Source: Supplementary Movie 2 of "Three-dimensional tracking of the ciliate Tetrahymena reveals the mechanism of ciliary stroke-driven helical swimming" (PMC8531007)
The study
The authors track the swimming of the small, transparent ciliate Tetrahymena in three dimensions by following fluorescent microbeads that the cells have swallowed. They use a prism-based tracking microscope (tPOT), which splits one image into two; the difference in y-position between the two images of the same bead gives its depth (z).

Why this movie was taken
It shows the raw recording from which trajectories are calculated. A living, untreated Tetrahymena thermophila cell that has taken up 0.2 µm fluorescent beads by phagocytosis swims in buffer in a chamber about 400 µm deep, at about 22.5 °C. The bright signal is bead fluorescence. Left and right halves are the two prism-split views of the same field at the same time, so one cell appears twice. Greyscale; recorded at 11 ms intervals for about 1.3 s, played at actual speed; the file has 39 frames, so not every recorded frame may be present. Scale bar 100 µm; no clock is printed.

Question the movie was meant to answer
Can the bead inside a freely swimming cell be followed in both views, and how does its position change over time?

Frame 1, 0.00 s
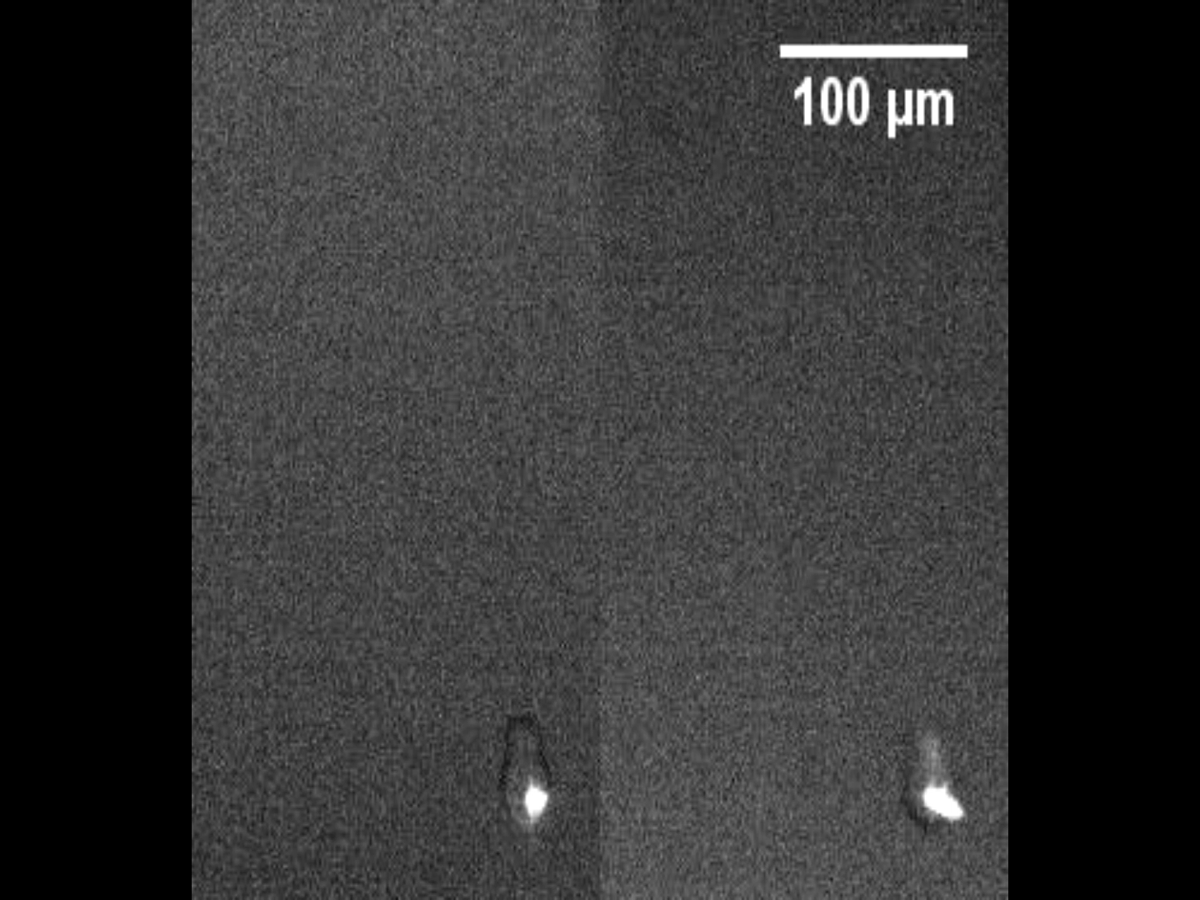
A single Tetrahymena swims by beating hundreds of cilia arranged in longitudinal rows along its body. In this ciliate, as known from other work, the power strokes push water backward and slightly to the cell's left (PMC12517402), so the cell rotates about its long axis as it advances and its path tends to be a helix. Viscosity dominates at this scale, so the cell cannot coast and its motion reports ciliary thrust almost instantly. Cilia near the mouth sweep particles into the oral apparatus, where phagocytosis packs them into food vacuoles. The saturated bright spot is roughly 11–15 µm across, far larger than one 0.2 µm bead, so it is probably one or more bead-filled vacuoles, enlarged by glare and defocus. The experiment uses this cargo as a tag: if it sits off the cell's axis, it should trace rotation as well as forward travel.

At this moment the cell, roughly 45–50 µm long (allowing for the file being squeezed sideways), is pear-shaped, with its tapered end, probably the anterior, pointing into the open field. The beads lie in the broad, probably posterior half, a few micrometres to one side of the midline. Both views capture them at nearly the same height, but depth cannot be read without the calibration. One frame cannot show whether the cell is moving; the tapered end predicts its heading.

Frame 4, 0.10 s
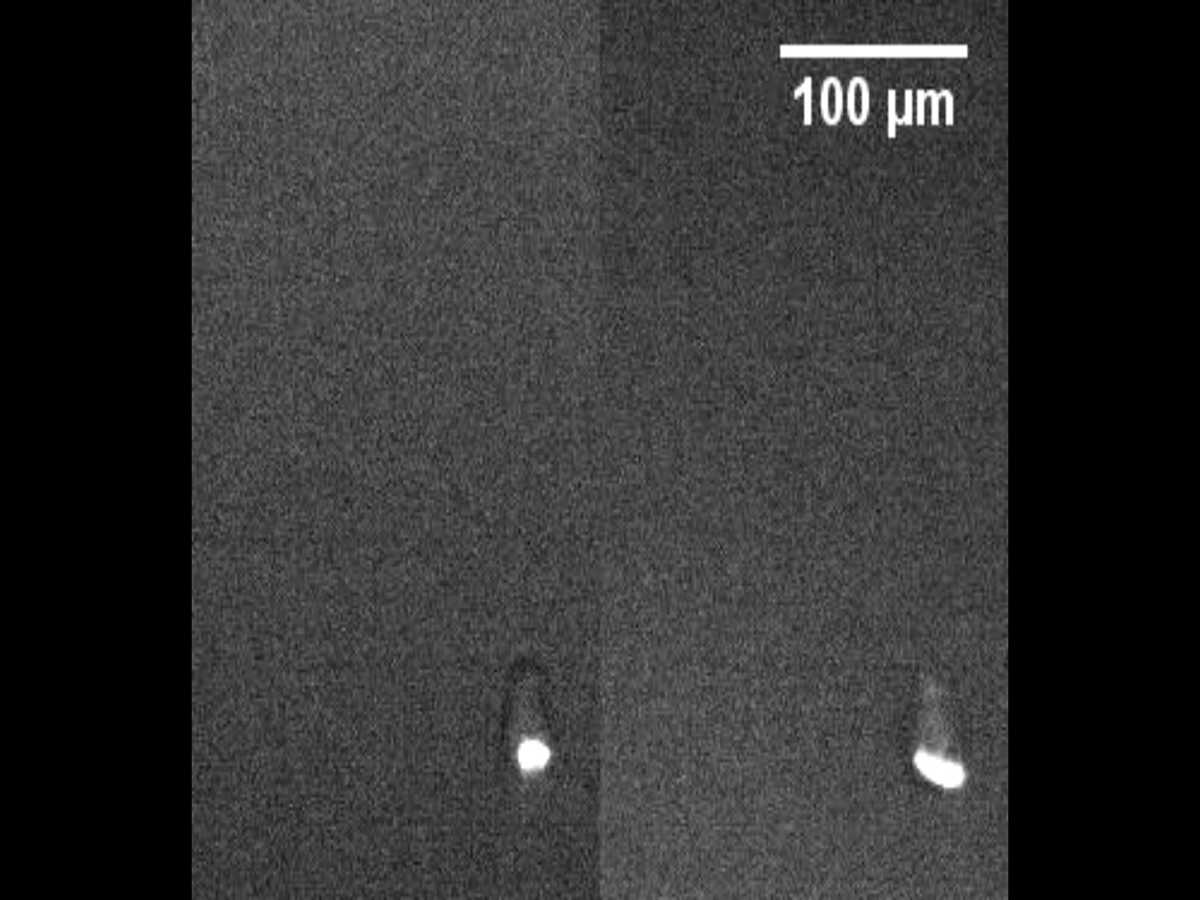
The cell is swimming forward with its tapered end leading, which supports the earlier reading of that end as the anterior. The beads advance about 18 µm in one view and 13 µm in the other over 0.1 s, an average in-plane speed of roughly 160 µm/s. Each successive step is longer, rising from about 105 to 210 µm/s, so either ciliary thrust is rising or the cell's heading is tilting into the image plane; uneven frame sampling could also contribute.

The beads' heights in the two views, almost matched before, now differ by about 6 µm, which indicates a change in depth. The bead spots also enlarge, rounding up in one view and stretching sideways in the other, as expected with defocus. The cell is therefore probably climbing or diving as it advances, although rotation carrying off-axis cargo around could add to the shift. The cargo stays in the posterior half and does not clearly cross the midline, so a turn about the long axis is not yet demonstrated.

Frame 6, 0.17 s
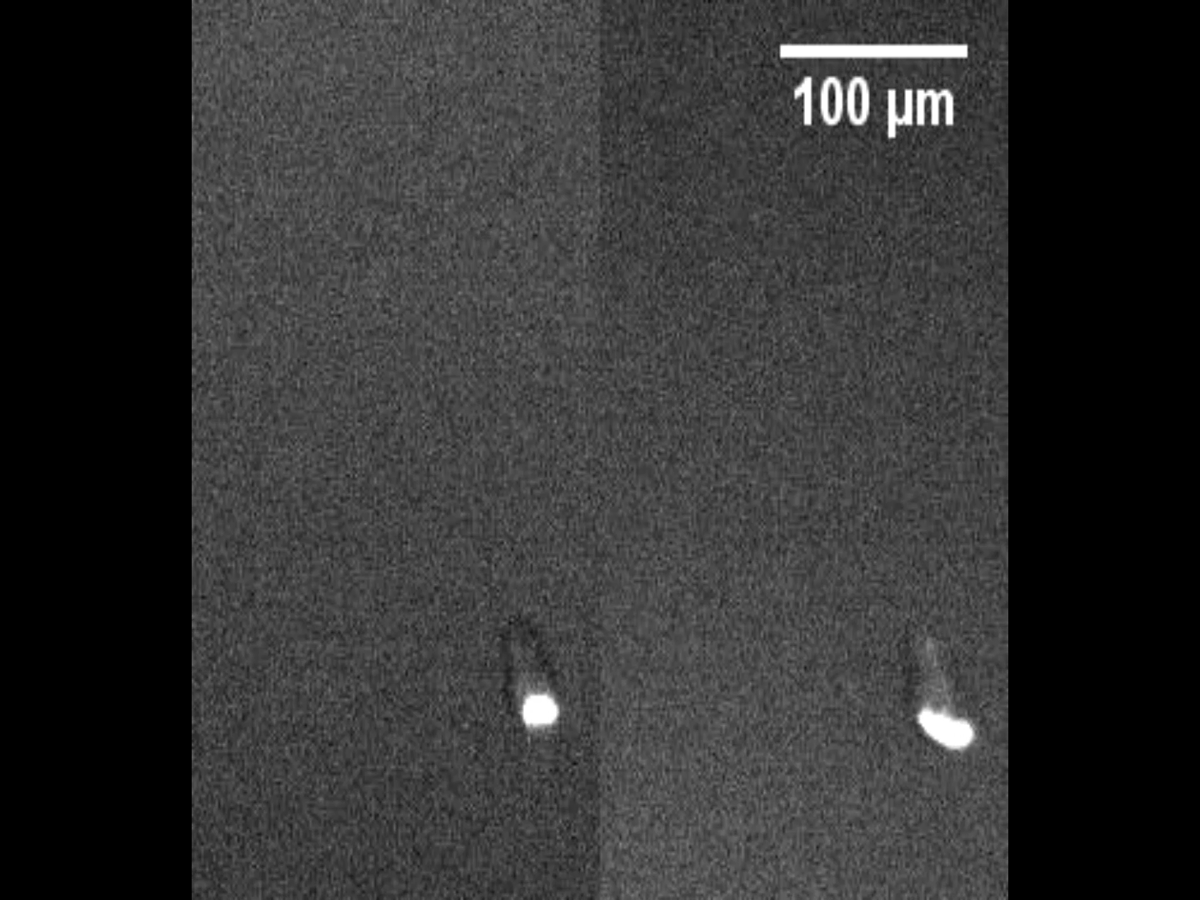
The cell is still swimming forward, and its body is now swinging as it goes. The posterior cargo drifts about 3–4 µm to one side while the tapered anterior leans to the other, so the long axis swings roughly 10–15° in the image plane. Both views show this, which favours a real body movement over blur. Net thrust drives the cell forward, and a sideways or turning component of ciliary beating probably pivots it. A ciliate swimming a helix holds its body oblique to its path, so this could be part of one turn; a simple steering change would look the same so far.

The beads advance about 17–18 µm in roughly 0.07 s, or about 255 µm/s, in two similar steps, so the earlier speeding-up has largely levelled off. Their height mismatch widens only slightly, to about 7–8 µm, so further depth change is small. The cargo stays at the posterior, and no complete rotation is yet visible.

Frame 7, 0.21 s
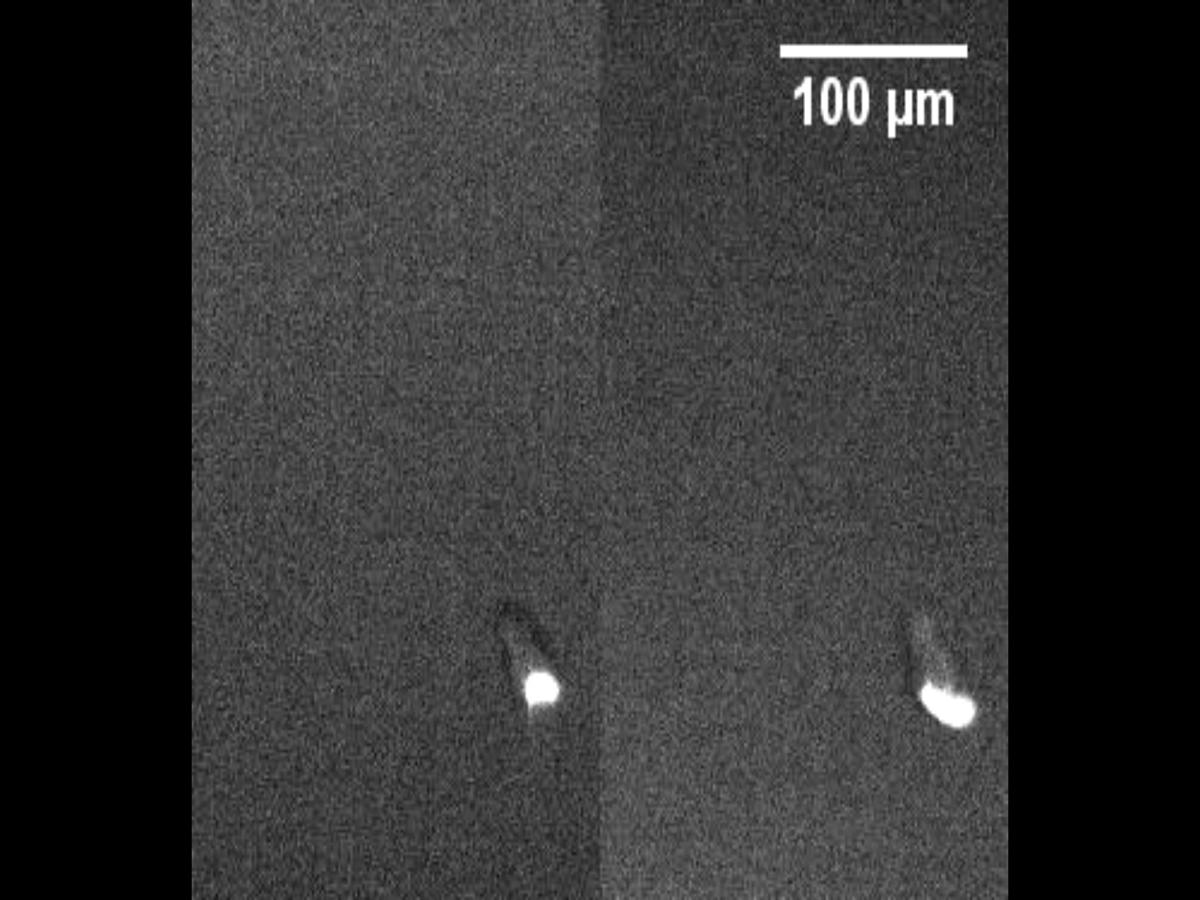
The cell keeps swimming while its body swings further in the same direction, so its long axis is now out of line with its travel. The anterior moves a few micrometres sideways in both views, but the beads drift only about 1 µm the other way, adding roughly 5–7° of tilt in 0.04 s. The axis now lies about 30° from the beads' nearly straight advance. Because viscosity stops momentum from carrying the turn on, unequal ciliary force around the body is probably still supplying torque. This persistent misalignment fits part of a helical turn, but a gradual steering change remains possible until the swing reverses. Posterior cargo also under-reports the sideways motion of the front.

The beads advance about 9 µm in each view, again near 260 µm/s, so forward thrust seems steady. Their height mismatch stays near 7 µm, so no depth change is resolved here, and rotation about the long axis is still not demonstrated.

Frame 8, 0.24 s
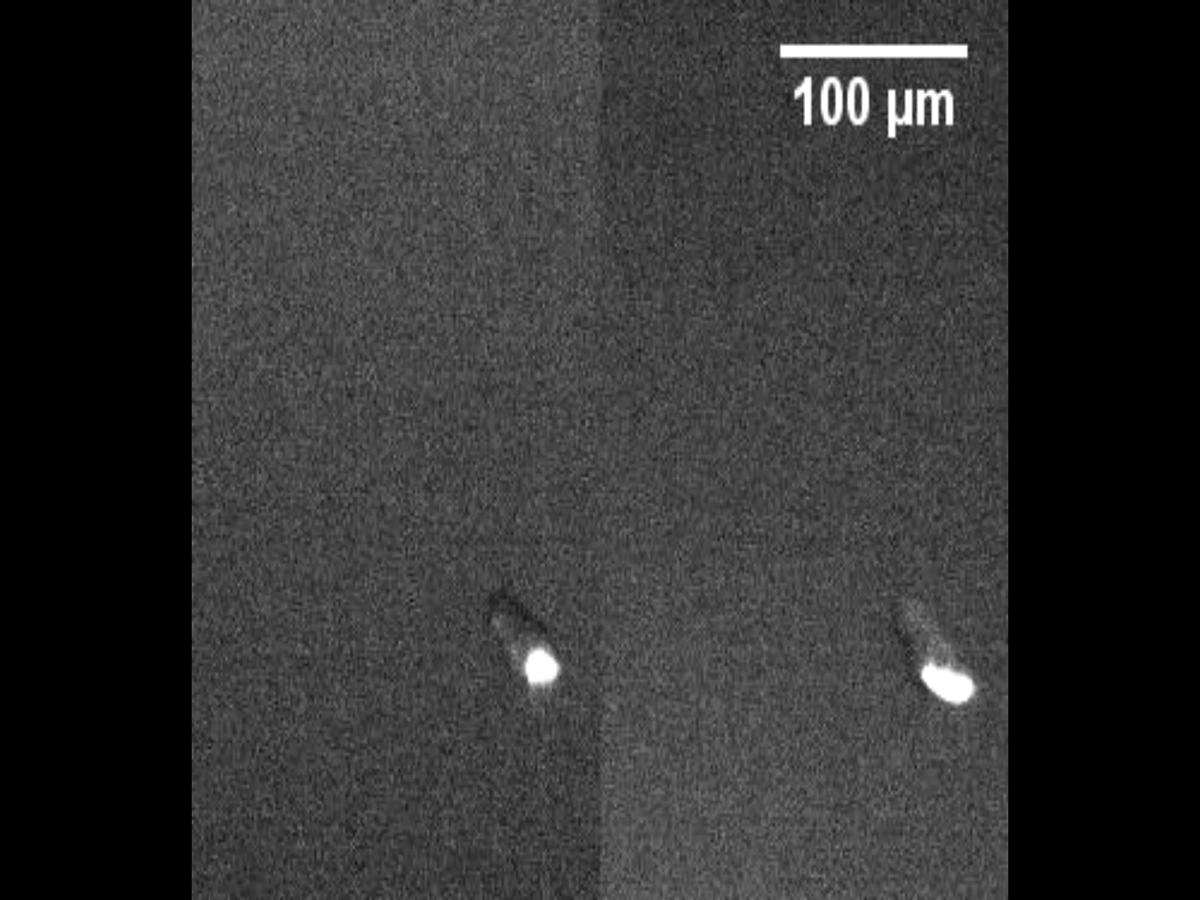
The cell is still turning as it swims, and the swing shows no sign of slowing. The anterior moves another 5 µm or so sideways in both views while the beads go almost straight ahead. This adds roughly 10° in about 0.03 s, so the long axis now leans close to 40° from the beads' course. The cell's apparent length barely changes, so most of this turn lies in the image plane. With the front moving sideways and the rear not, the cell's middle is probably veering toward the leaning side, a curve the posterior cargo largely misses.

A sustained imbalance in ciliary force around the body probably still drives the turn. If this is part of a helical cycle, its extreme has not been reached; steering remains possible.

The beads advance about 9 µm, again near 260 µm/s, so thrust seems steady. Their height mismatch is near 6.5–7 µm, a drop too small to resolve, and the cargo shows no clear midline crossing, so neither depth change nor axial rotation is resolved.

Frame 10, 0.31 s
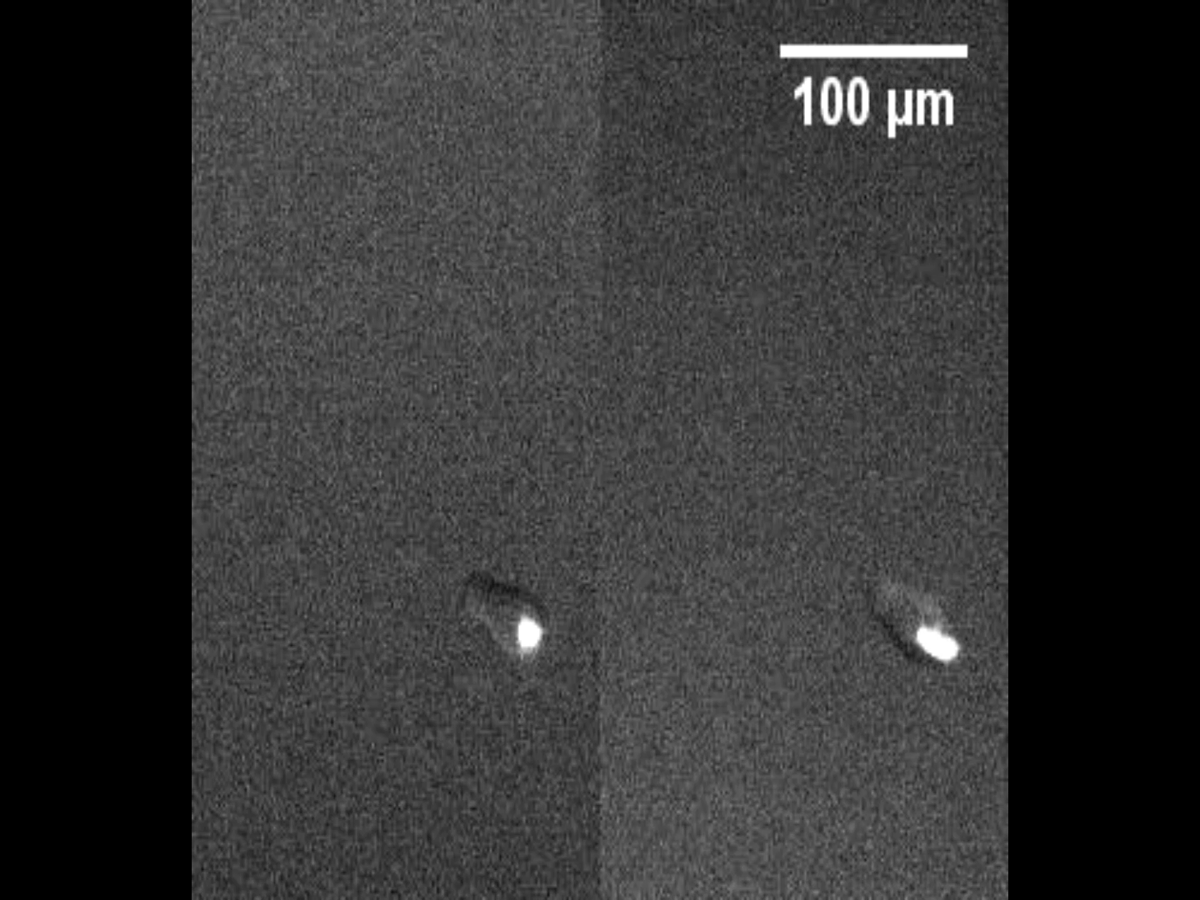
The cell is now turning its path as well as its body. The beads no longer go nearly straight ahead. Their course bends to roughly 25–30° toward the side the anterior leans to, so the rear has begun to follow the front. The long axis swings about another 15°, at a rate somewhat slower than before, and now lies near 55° from the beads' original course. Because the course bends too, the angle between body and travel narrows from about 40° to 30°. That is what a helical swimmer holding its axis oblique to its path might do, but a sustained steering turn fits equally well, since the swing has not reversed.

The beads advance about 15–17 µm in 0.07 s, near 235 µm/s, slightly slower than before. Their height mismatch shrinks from about 6.5 to 4 µm and the spots become more compact, suggesting the cargo's depth is reversing its earlier change. The slight slowing could reflect motion out of the plane. The body keeps about the same length and breadth, so its outline gives no sign of axial rotation.

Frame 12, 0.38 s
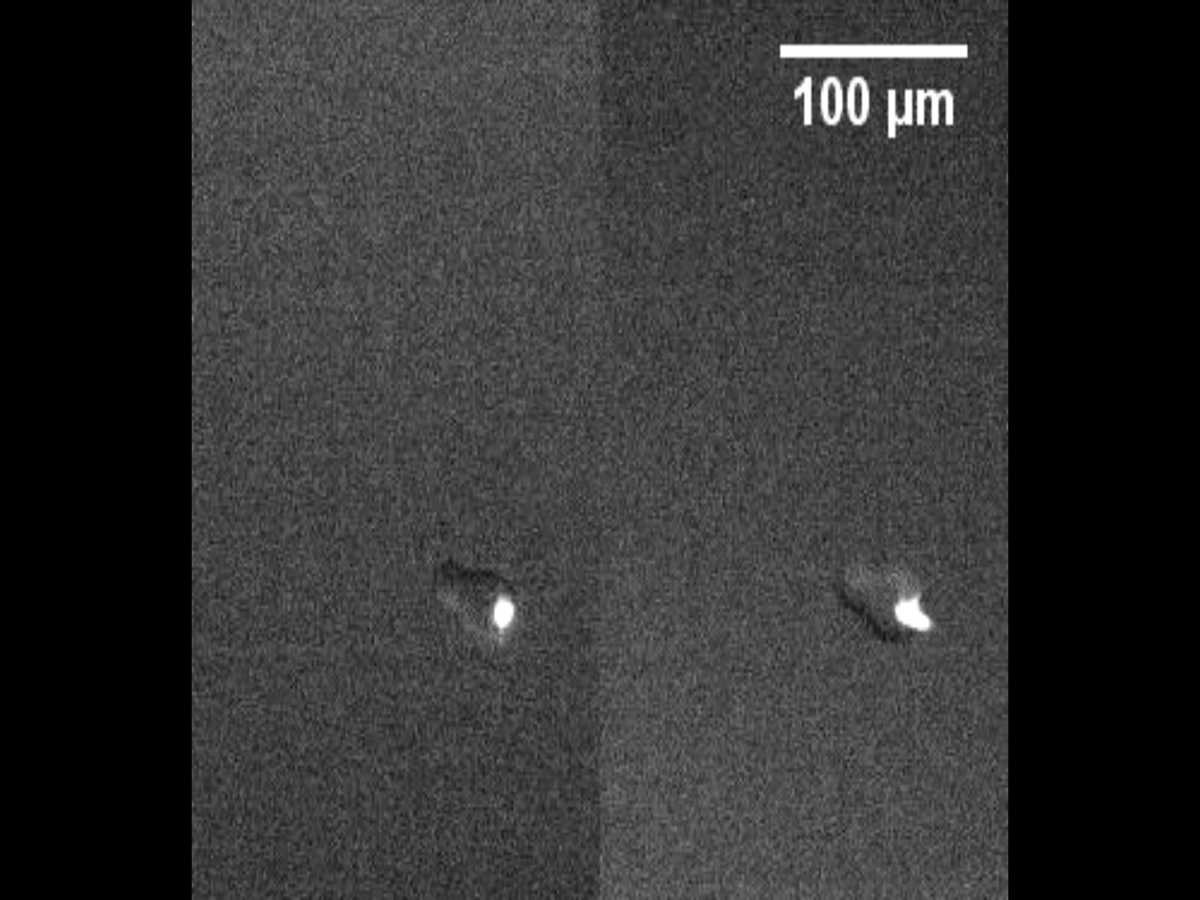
The cell keeps curving, but its rear has now caught up with its front. The beads' course bends roughly another 30°, to about 60° from where it began, while the long axis swings only about 5° more. The angle between body and travel therefore shrinks from near 30° almost to zero. Ciliary torque in the image plane is probably weakening or rotating out of it, as expected when a helical swimmer rolls, though a steering turn nearing its end would look similar.

The cargo now lies against the flank on the outside of the bend, with more of the broad posterior exposed on the inner side in both views. It lay toward this same flank at the start and nearer the midline in between, which could hint at rotation about the long axis, but the shift is only a few micrometres and the spot is blurred.

The beads advance about 16–18 µm, near 245 µm/s. Their height mismatch falls from about 4 to under 1 µm, almost its starting value, supporting a reversal of the earlier depth change; rolling off-axis cargo could contribute to it.

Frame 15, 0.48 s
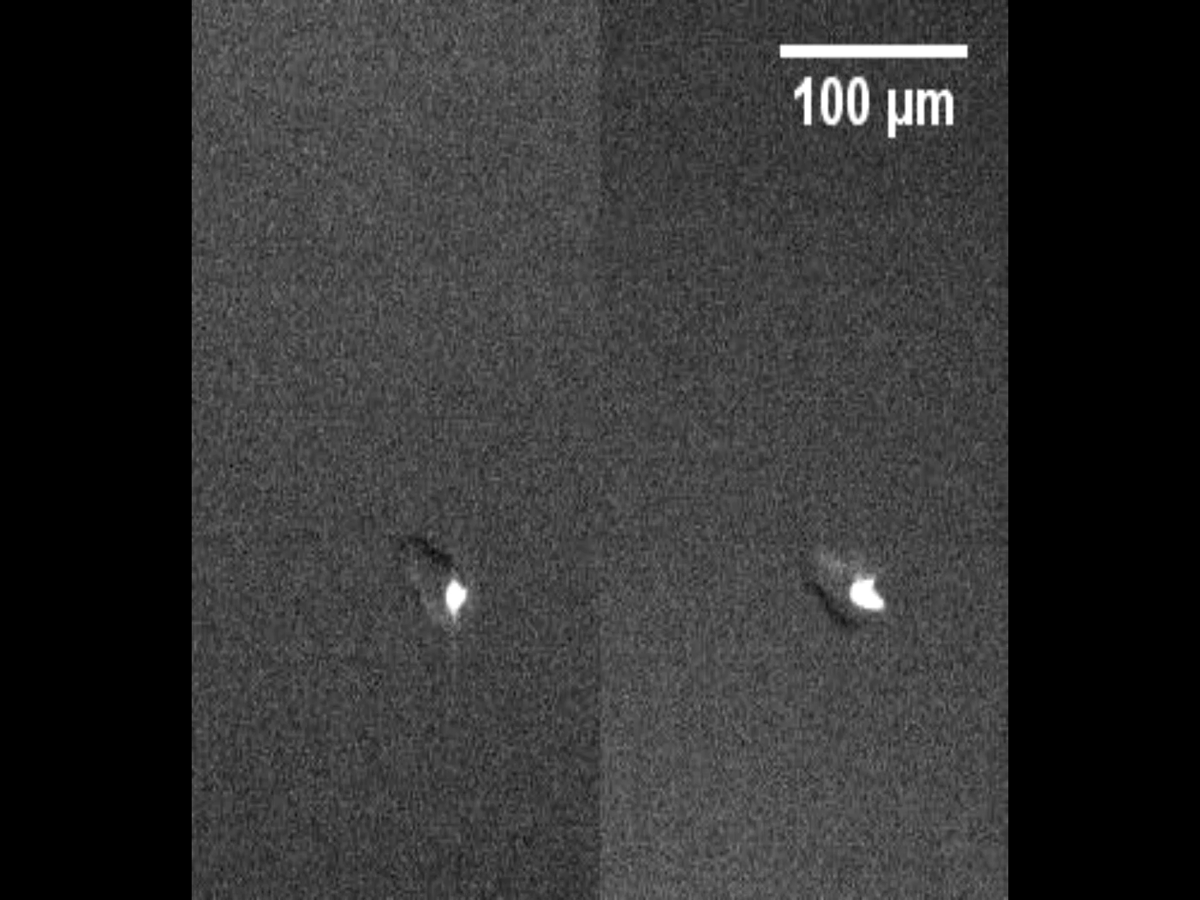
The cell stops swinging the same way and probably begins to swing back, while its rear keeps curving. In one view the long axis comes back roughly 10°; in the other it stays near its earlier tilt. The beads' course bends about another 15–20°, to nearly 80° from its start, so the body becomes oblique to the rear's path again, but now with the anterior on the other side of it. This is probably ciliary torque changing direction as the cell rolls, which favours a helical cycle over one steady steering turn. A second steering change, or cargo carried around the axis, could also contribute.

The cargo stays on or near the same flank and the body outline keeps much the same size, so axial rotation remains unproven. The beads advance about 26 µm in fairly even steps, near 260 µm/s, so propulsion continues. Their height mismatch stays within 1 µm of zero and the spots are at their most compact, as if depth is passing an extreme near focus.

